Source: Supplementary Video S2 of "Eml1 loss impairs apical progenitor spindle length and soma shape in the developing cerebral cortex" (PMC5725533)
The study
The authors compare wild-type mice with HeCo mutants, which lack full-length Eml1. Part of the work measures microtubule plus-end growth in cultured cortical progenitors.

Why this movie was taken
It illustrates the tracking method. It is a higher magnification of one interphase cell from Video S1, which is wild type. Progenitors from E12.5 cortex were co-transfected with EB3-mCherry, which marks growing microtubule plus-ends, and BLBP-EGFP, which identifies radial glial cells, then imaged live after two days in culture. Only EB3-mCherry is shown, in black on a white background; each frame is a maximum projection of three spinning-disk confocal planes. Coloured lines, where present, are manually drawn tracks, each for one EB3-positive microtubule. Single panel. Original recording: one frame per second for 2 min; display rate 10 frames/s. The file has 150 frames, so its exact timing is unsure. No clock or scale bar is visible in the frames checked.

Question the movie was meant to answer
How do individual EB3-labelled microtubule plus-ends move over time in this cell, and can they be followed one by one?

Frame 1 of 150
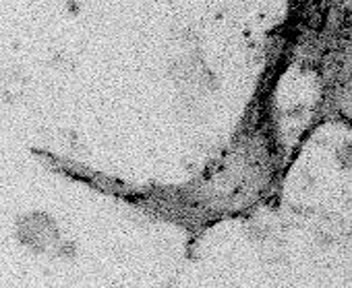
This is a wild-type cortical progenitor in interphase, in contact with neighbouring cells, whose microtubule array supports its processes and provides tracks for transport. Each microtubule grows by adding GTP-tubulin at its plus end. EB proteins recognise the nucleotide state of freshly assembled lattice (shown for EB1, PMC2761489), turn over within seconds, and are lost when growth stops. A moving EB3-mCherry comet therefore reports a growing end, while pausing or shrinking microtubules are largely unseen. The movie asks whether single ends can be followed, the measurement needed to compare these cells with HeCo cells lacking full-length Eml1.

At the start, the cell body extends a tapering process on one side and a thick strand on the other, running toward neighbouring cells. The paler oval within the cell body is probably the nucleus, which largely excludes EB3, so comets seen there run over or under it. Separate EB3 spots and short streaks dot the cell body and process, consistent with many plus ends growing at once, over a haze of unbound EB3. Signal is densest in the strand, where microtubules may be bundled with overlapping comets, although thicker cytoplasm could contribute. A thin, EB3-rich arm curves along a cell-free gap to touch the cell body at a pointed corner, and may belong to a neighbour. One frame cannot show direction or speed, nor which spots are truly growing ends.

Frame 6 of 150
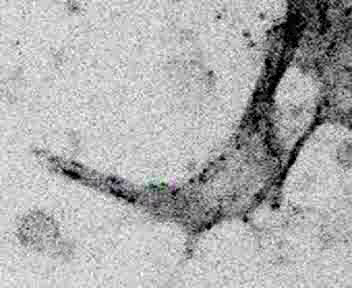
Within a few images, the cell redistributes EB3 while its processes and edges largely keep their shape. That fits individual microtubule ends starting and stopping growth inside a steadier cell architecture. An isolated spot over the nucleus hardly moves and then is gone in the latest image. Its microtubule may have paused or begun shrinking and so lost its EB3, but the end could also have left the imaged planes. Meanwhile EB3 spots along the smooth edge between strand and process shift toward the process, and EB3 beside the nucleus forms an oblique streak pointing to a spot at the opposite edge. Both fit ends growing along the membrane, although overlapping comets could look similar.

EB3 streaks persist farther out in the process, where successive comets may share a path or some EB3 may sit on bundled lattice. The first hand-drawn tracks mark candidate ends in the process and at its base; they are too short to show direction. Each image is held for two or three movie frames, so this interval holds only three moments.

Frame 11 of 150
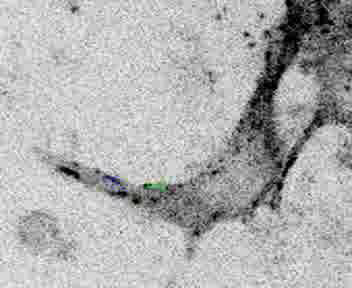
The microtubule array keeps exchanging its growing ends while the cell's outline holds. Along the smooth edge of the cell body, one EB3 spot stays nearly in place and is then lost in the latest image, while a short streak nearer the process also fades. A neighbouring spot persists, so the loss is not simply a dimmer image. Individual ends have probably paused, begun shrinking or left the imaged planes, each independently of its neighbours.

On the opposite edge, near the corner, the EB3 spots at the membrane fade while the oblique streak beside the nucleus remains. This fits ends reaching the cortex and ceasing growth there, but no continuous run of one comet confirms it.

Farther out, the process keeps its densest streak, which only creeps toward the tip. A single steadily growing end should have moved farther, which favours overlapping comets, stalled ends or EB3 on bundled lattice. The tracks in the process and at its base are clearer, but their direction is still unreadable.

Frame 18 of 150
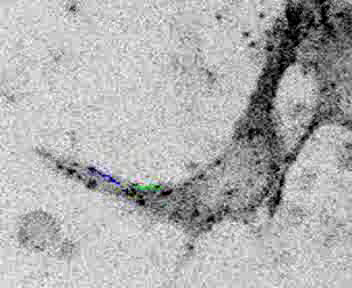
Two microtubules in or near the process now appear to be growing outward, with their plus ends toward the tip. The hand-drawn tracks in the process and at its base both advance tipward, and an EB3 spot sits at the leading end of the track farther out. Polymerisation in this direction probably extends or renews the tracks for transport into the process.

At the opposite pole, a dense group of EB3 spots advances down the strand toward the nucleus. Ends there are therefore growing from the neighbouring cells' side toward the cell body, the same overall direction as those in the process.

The dense EB3 streak near the process tip creeps tipward, then weakens and breaks into small spots. This argues against stable lattice binding alone and favours a cluster of ends that stop growing or separate. Meanwhile EB3 spots gather at the base of the process and then thin out, so new ends probably keep entering or starting growth there.

In the arm, EB3 becomes sparser along its length but dense in the spike at its tip, with streaks advancing toward that corner as successive ends grow along it.

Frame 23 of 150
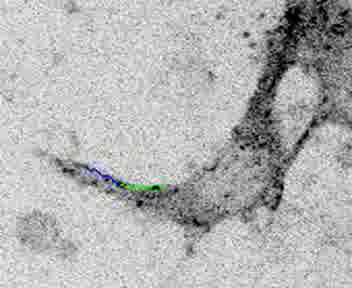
A microtubule at the base of the process keeps growing toward the tip, shown by its hand-drawn track lengthening until it meets the start of the track farther out. An EB3 spot lies near the rear of this longer track, so another end may be following the same path, perhaps along a shared bundle, although its origin cannot be traced. The outer track hardly lengthens, but a thin EB3 streak now continues beyond it toward the tip. That end may have grown on past the drawn line, or a different microtubule may lie ahead.

The dense group of EB3 spots at the mouth of the strand moves farther toward the nucleus, so several ends are growing into the cell body together. Along the smooth edge, one EB3 spot stretches into a curved streak and shifts slightly toward the process. This probably reports an end growing along the membrane, guided by the edge; a small edge ruffle could look similar. Nearby spots fade independently.

At the corner, the arm's pointed spike becomes shorter and blunter, suggesting slight retraction or loss of EB3 from its tip. The broader cell shape holds.

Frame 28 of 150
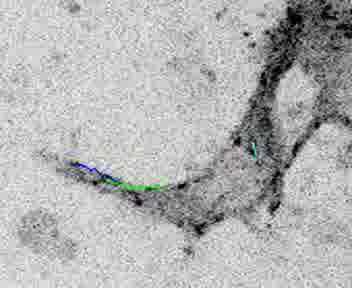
Two microtubules continue growing toward the tip of the process, one following the other. The outer track now runs over ground that held only a thin EB3 streak at the last note, supporting the idea that its end had grown past the drawn line. The track from the base now overlaps the rear of the outer one, so the second end probably follows a shared bundle or pre-existing microtubule. Growing along common paths would keep the process's array aligned.

Along the smooth edge, the single curved EB3 streak gives way to several spots and then to a broken line leading to the base of the process. This fits ends growing along the membrane into the process, though no one comet can be linked across these images.

The group of EB3 spots at the mouth of the strand settles at the near side of the nucleus. A new short track beside it, aligned with the strand, marks another candidate end; its direction is not yet readable. The corner spike narrows but keeps its length, so continued retraction now looks unlikely.

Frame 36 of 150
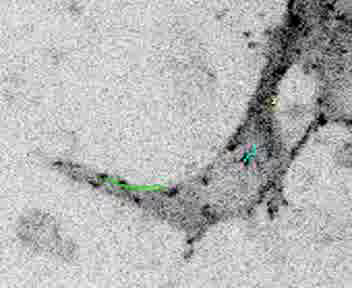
The cell now shows a third microtubule growing away from the neighbouring cells, this time across the cell body. The short track where the strand enters lengthens obliquely over the nucleus, with an EB3 spot at its leading end, although the displacement is small. A new track starts higher in the strand, on the side facing the gap; its direction is not yet readable.

In the process, the outer track is no longer drawn, but an EB3 spot continues tipward from where the line ended, so that end probably kept growing after tracking stopped. The following track lengthens only slightly.

At the edge opposite the smooth one, an EB3 clump shifts outward into the base of the fine protrusion and thins into a narrow streak reaching a spot that was previously separate. Successive images carry the signal steadily outward, so ends are probably growing into the protrusion. The neighbouring corner spike broadens and forks, so its edge is more dynamic than the steady outline described earlier.

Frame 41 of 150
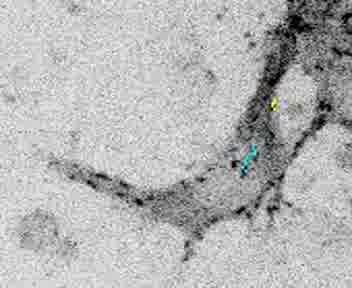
The microtubule tracked over the nucleus keeps growing away from the strand: its hand-drawn track lengthens again along the same oblique line, with EB3 at the leading end. This strengthens the earlier reading of its direction. The dense EB3 group at the mouth of the strand breaks up, but one spot from this region moves on beside the tracked end, probably a neighbouring microtubule still growing after others paused. The track higher in the strand lengthens slightly toward the cell body, suggesting growth in the same direction, but the step is barely larger than the spot.

The second track in the process is no longer drawn, yet EB3 spots persist along both sides, so several ends probably still grow there; the lost track marks the end of one followed run, not of growth in the process.

Along the edge between the corner and the fine protrusion, the EB3 clump gives way to a more continuous line following the concave membrane, consistent with ends growing along the cortex. EB3 in the protrusion reaches slightly farther out, as expected if an end continues into it.

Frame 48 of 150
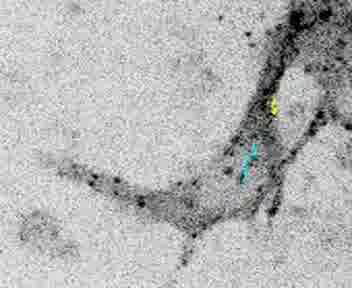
Microtubules keep growing from the strand over the nucleus, and a neighbouring end follows a similar course beside the tracked one. The oblique track gains another small step, with EB3 still at the front. The EB3 spot beside it also shifts away from the strand, and a second spot appears briefly behind it. The neighbour is therefore probably a separately growing plus end. The track higher in the strand lengthens a little toward the cell body, which supports the direction suggested earlier.

At the base of the process, one EB3 spot stays in place throughout, as a spot has since the first image, while spots farther out rearrange. A freely growing end should have moved on, so this is more likely a site where successive ends pass or pause, or an EB3 cluster. In the fine protrusion, the outermost EB3 moves farther out, consistent with an end growing within it or slight extension of the protrusion.

At the corner spike, the side branch fades in the latest image and EB3 gathers into one thick streak along the main spike, perhaps as several ends converge there; a shift of the edge could contribute.

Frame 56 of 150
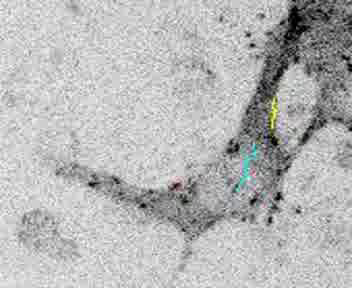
The microtubule followed over the nucleus continues to grow away from the strand, but unevenly: its track stands still for one image and then lengthens obliquely. A brief pause is likely, though a hand-placed track could lag its comet. The end in the strand advances clearly, with EB3 at and just beyond the track's front, so its growth toward the cell body is now established.

The neighbouring EB3 spot beside the oblique track fades while the tracked end goes on. Its microtubule probably stopped growing or left the imaged planes, so the two ends behave independently even where they run side by side. Near the base of the process, EB3 spots gather along the smooth edge and a new track begins around one; it has not yet moved enough to show direction.

At the corner spike, the thick EB3 streak breaks into separate spots, favouring a transient group of ends over stable lattice binding, although narrowing of the spike could contribute.

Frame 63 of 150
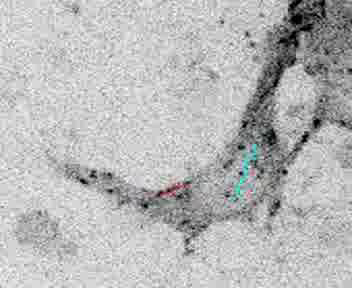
The microtubule newly followed near the base of the process grows toward the tip: its track lengthens along the smooth edge in uneven steps, with EB3 near its front. This settles the direction left open last time and makes it a third tipward run, as expected if most plus ends point outward in the process.

The end in the strand gains a little more ground toward the cell body, then its track stops being drawn. A dense EB3 clump remains just ahead of where the line ended, so the end was probably lost among overlapping comets, although it may have stopped growing. The oblique track over the nucleus advances clearly again, so its earlier stall was only a pause.

EB3 in the arm forms a near-continuous line, then separates into spots that shift toward the corner, favouring several closely spaced growing ends. The fine protrusion below the cell body loses its outermost EB3 and looks shorter, as expected if the end that had grown into it stopped; partial retraction is also possible.

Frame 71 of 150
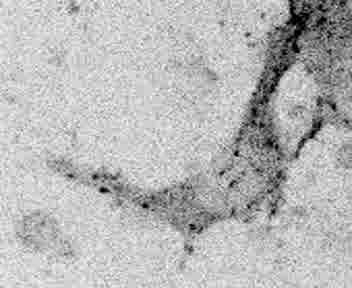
The cell's plus ends keep turning over after the last followed runs have ended. The oblique track over the nucleus stops being drawn first, then the one near the base of the process, which gains little more ground. Both ends probably paused, began shrinking or merged with neighbouring EB3. Growth has not ceased, because untracked EB3 spots still appear over the nucleus and near the smooth edge. In the outer process, spots form a longer streak and then separate into clusters, again favouring several ends sharing a path. A spot at the process base stays nearly fixed, which fits a stalled or repeatedly used site better than one steadily growing comet.

In the arm, separate EB3 spots fill into a dense line that finally bends and ends short of the cell body. Several closely spaced ends advance toward the corner there, one behind another, and the visible break supports the arm being a separate process, probably a neighbour's, that touches this cell. The EB3 clump at the strand's mouth lasts through most of the interval before shrinking, so it is probably a temporary gathering of ends.

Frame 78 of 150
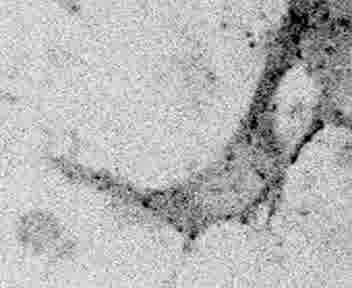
The arm beside the cell carries a train of growing microtubule ends toward the corner. Its EB3 alternates between beads and a line because successive streaks advance one behind another, so continual growth from the neighbouring cell's side, more than a static EB3-coated bundle, explains its lasting signal.

At the corner, scattered EB3 gathers into two diverging strands. The outer one lies in the arm's spike, while the inner one sharpens into an oblique streak beside the nucleus, reaching the edge of this cell's body. Ends are probably growing along separate paths to two edge points, though no single comet could be followed in the inner strand.

Near the smooth edge, several EB3 spots weaken, probably as those ends pause, shrink or leave focus, while others still shift from the strand toward the nucleus. Growth in the cell body therefore thins but continues.

The fine protrusion keeps little EB3 beyond its base. In the outer process the clusters thin, yet the spot at its base stays put, again suggesting an anchored or reused site. No track is drawn.

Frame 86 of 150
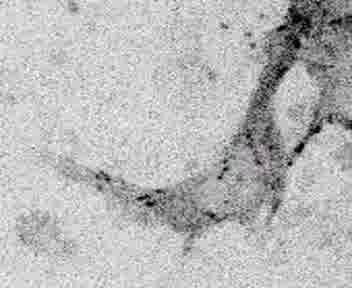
The cell body shows several plus ends running away from the strand along both of its edges. Near the smooth edge, an EB3 spot gives way to paired streaks and then a short row of spots whose front lies farther toward the process; the signal advances at a steady rate from image to image, as one or two growing ends would. On the opposite edge, EB3 forms a streak and then a compact clump that moves from the corner side toward the fine protrusion, so another end follows the cortex in the same overall direction.

At the corner, the inner strand disappears while the outer one remains. The inner strand was therefore probably a brief convergence of ends rather than a lasting EB3-coated bundle. The arm changes from a continuous line to beads, as its closely spaced ends move apart.

At the process base, EB3 resolves into paired short streaks at nearly the same site, so more than one end probably uses it. At the strand's mouth, spots form a descending row, possibly ends entering the cell body.

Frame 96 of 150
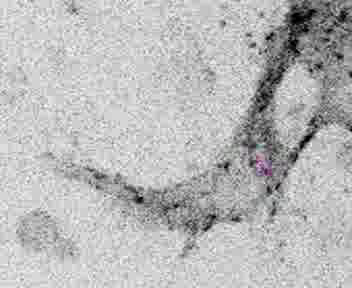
The cell sends another microtubule from the strand into the cell body, this time toward the corner. A new hand-drawn track starts faintly at the strand's mouth, becomes clear, then bends obliquely along the flank touched by the arm. It lengthens over ground where a short EB3 streak had just lain ahead of it, so the streak was probably the growing end. This supports the earlier suggestion that the descending spots were ends entering the cell body.

The arm's beads fuse into a continuous line, with spots leading on to the corner, consistent with closely spaced ends growing along it. On the edge bearing the fine protrusion, EB3 continues to move toward the protrusion, collects at its base and then appears within it, so ends probably re-enter it.

The row along the smooth edge moves on over the nucleus and thins as its leading spots fade, in line with growth toward the process. In the process, the base's paired streaks give way to one spot slightly nearer the tip, possibly a renewed outward run.

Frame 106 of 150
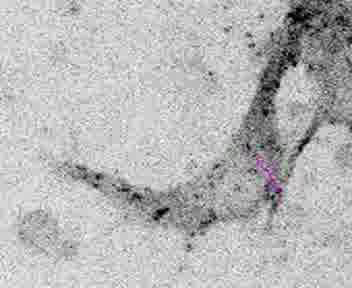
The microtubule heading for the corner keeps growing away from the strand. Its hand-drawn track gains little at first, then lengthens along the same oblique path until it nears the base of the corner spike, with EB3 at or just beyond its front. The slow start spans distinct images, so growth probably quickened, though a hand-placed track could lag. This is a clear run from the strand along the flank of the nucleus.

The arm loses EB3 from its stretch nearest the corner, while a dense segment farther back moves slowly toward it. The loss suggests that the leading ends stopped growing; the moving segment fits a tight group of ends following them.

At the cell-body side of the process base, an EB3 clump forms near the membrane and then barely moves, probably as ends converge or pause. The long-lived spot at the process base gives way to a streak that starts to creep tipward. In the fine protrusion, a few spots drift outward as EB3 thins, so ends probably still enter it.

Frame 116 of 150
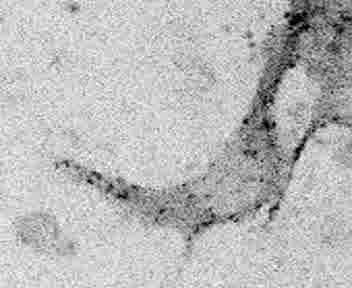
Growing microtubule ends now advance through several parts of the cell at once, all away from the strand's far end. On the side of the strand facing the gap, an EB3 spot strengthens as it moves toward the nucleus, gaining distance in nearly every image, so it reports an untracked but steadily growing end or small group. In the process, a streak on the side facing the protrusion moves from the base toward the tip.

In the arm, the dense segment keeps shifting cornerward, and by the latest image a thinner line ahead of it reaches the corner. Successive ends are therefore growing along a shared path.

The track toward the corner is no longer drawn. An EB3 streak lingers in the spike for most of the interval and then shortens into a small hook, so an end may have reached the tip and stopped, though bending of the spike could contribute. EB3 gathers at the base of the fine protrusion, then spreads along the edge and into the protrusion, suggesting that ends enter it repeatedly. The clump near the process base disperses early, supporting a temporary gathering, and a small EB3 group becomes distinct at the tip.

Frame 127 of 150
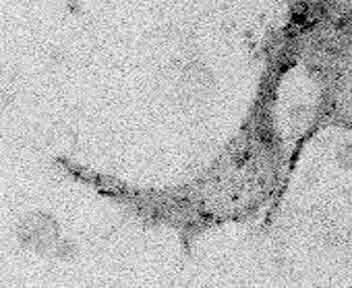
The cell continues to direct microtubule growth outward along its process. On the side facing the fine protrusion, an EB3 cluster resolves into a distinct streak that moves tipward in almost every image, as expected for one plus end, or a few close together, growing along the membrane. Nearer the tip, a thin EB3 line appears in the latest image, so other ends have probably grown in or resumed growth there.

At the strand's mouth, a spot stretches into a short streak, then becomes a loose cluster shifted onto the nucleus, as neighbouring ends grow and separate. On the side facing the gap, the EB3 spot keeps moving toward the nucleus, becoming more diffuse as it goes, so its end is still growing.

At the corner, the small hook gives way to a short streak farther out in the spike, then to a beaded line linking it with the arm. This weakens the idea that growth there had stopped; new ends probably enter repeatedly. EB3 remains at the protrusion's base for most of the interval, then thins as its growing ends pause or shrink.

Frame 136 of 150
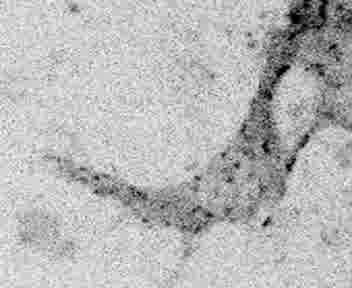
The cell sends more microtubule ends from the strand over the nucleus. The loose EB3 cluster at the strand's mouth resolves into two aligned spots farther along an oblique path, then a faint line that breaks up, as expected if a few ends grew and then paused or shrank. The spot on the side facing the gap sharpens again and keeps advancing toward the nucleus, so it is a growing end, or a small group, and not a fixed site. Another faint spot crosses the nucleus toward the edge bearing the protrusion.

In the arm, EB3 disappears ahead of the dense segment, leaving one compact spot in the corner spike. The ends linking the two have probably stopped growing. The segment itself continues slowly cornerward, which fits slower growth of a tight group better than EB3 bound in place along a bundle.

In the process, the streak facing the protrusion barely advances and then weakens, while EB3 gathers nearer the base, suggesting that new ends replace those that stop. A spot lingers in the fine protrusion, then vanishes, fitting another brief entry.

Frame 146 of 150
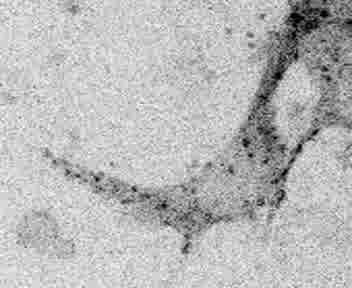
Microtubule ends in the arm resume their advance to the corner. The dense EB3 segment keeps moving cornerward and extends until an almost continuous line reaches the corner, supporting the earlier idea that its ends were still growing. A cluster of spots appears at the corner before the line gets there, so other ends probably arrive separately, perhaps along the flank of this cell's nucleus. In the corner spike, the compact spot fades to a faint line, consistent with ends that stopped growing, although retraction could contribute.

EB3 returns to the fine protrusion as a spot near its base that becomes a thicker streak, so ends probably enter it repeatedly. At the strand's mouth, the spot followed on the side facing the gap breaks up at the border of the nucleus, ending its long advance, while a curved streak forms on the opposite side and then separates into spots. Separate groups of ends thus keep entering the cell body. EB3 spots still line the process and become distinct at its tip; no track is drawn, but several shift tipward between images, so growth there remains outward.

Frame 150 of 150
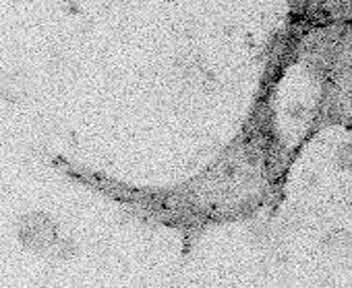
In this last step, a single image on, the cell exchanges part of its visible growing ends at its usual pace. EB3 spots at the strand's mouth and near the smooth edge fade or vanish, as expected if those ends paused, shrank or left focus, while two compact spots stand out near the edge bearing the protrusion. In the arm, the EB3 line thins farther back but stays dense close to the corner, so ends may be reaching the corner while fewer follow. In the fine protrusion, the streak becomes a row of beads.

The farthest EB3 spots in the process now lie closer to its base, suggesting loss of the outermost ends or slight tip retraction.

Overall, some ends were followable in the strand, over the nucleus and in the process, and nearly all readable motion ran away from the neighbouring cells toward the process tip; the arm's ends moved cornerward. Crowding in the strand and at the corner still hides many single ends.

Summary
Microtubules in this wild-type interphase progenitor grow at many plus ends at once, each carrying an EB3 comet that is lost when growth stops or the end leaves focus. The cell keeps its overall shape, with a nucleus-containing body between a tapering process and a thick strand that joins a cluster of neighbouring cells. Each image is held for two or three frames, so the 150 frames hold 60 images, about one minute at the stated one image per second. By frame 28 (about 11 s), two followed ends run tipward in the process, apparently along a shared path, while a group of ends enters the cell body from the strand. Between frames 28 and 63 (11–25 s), one end grows obliquely from the strand over the nucleus, another advances within the strand, and a third process run heads tipward. By frames 96–106 (38–42 s), another end runs from the strand toward the corner. Afterwards no track is drawn, yet untracked comets keep moving the same way, including one down the strand (frames 106–146) and one along the process (frames 106–127). EB3 repeatedly enters the fine protrusion without lasting extension. Such turnover probably renews transport tracks within a steadier cell.

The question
The movie answers yes for a subset of ends. Six hand-drawn runs can be followed, and all advance in small, uneven steps away from the neighbouring cells: down the strand, over the nucleus and out along the process. Frames 18–28 show this in the process, frames 28–63 over the nucleus, and frames 96–106 toward the corner. The untracked signal agrees: position–time plots along the strand, cell-body edges, process and protrusion show mostly outward-slanting lines. Single ends are hardest to separate in the dense strand and at the corner. The followed ends cover roughly 5–8% of the nucleus's length per image; without a scale bar this cannot be turned into micrometres per second. The one-minute timing is likely because Video S1 shows the same images shifted by four, so the two files together hold 64 images, too many for two-second spacing within two minutes. The lines are manual selections that partly hide their comets, so they illustrate tracking but do not independently validate it.

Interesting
Plus ends grow in one overall direction from end to end of the cell: toward the nucleus in the strand, past it, then tipward in the process. Confidence is fairly high for direction. A microtubule-organising site near the strand's contact with its neighbours would explain this; that is a guess, but in cortical tissue the centrosome of apical progenitors lies at their apical end (PMC3711042). Labelling centrosomes, or nocodazole washout with EB3, would test it.

The arm beside the cell body carries closely spaced comets moving toward its spike throughout the movie. This explains its lasting EB3 better than a static coated bundle. It is continuous with a neighbouring cell in Video S1 and at times separates visibly from this cell, so it is probably the neighbour's process; a membrane label would settle this.

One EB3 spot at the process base hardly moves from frame 1 to about frame 88, unlike the comets around it, and a streak then leaves its site tipward. It may be a stalled or reused growth site, or an EB3-binding structure; EB3 is known at centriolar satellites (PMC4518901). Confidence is low. Imaging tubulin and a centrosome marker with EB3 would distinguish these.

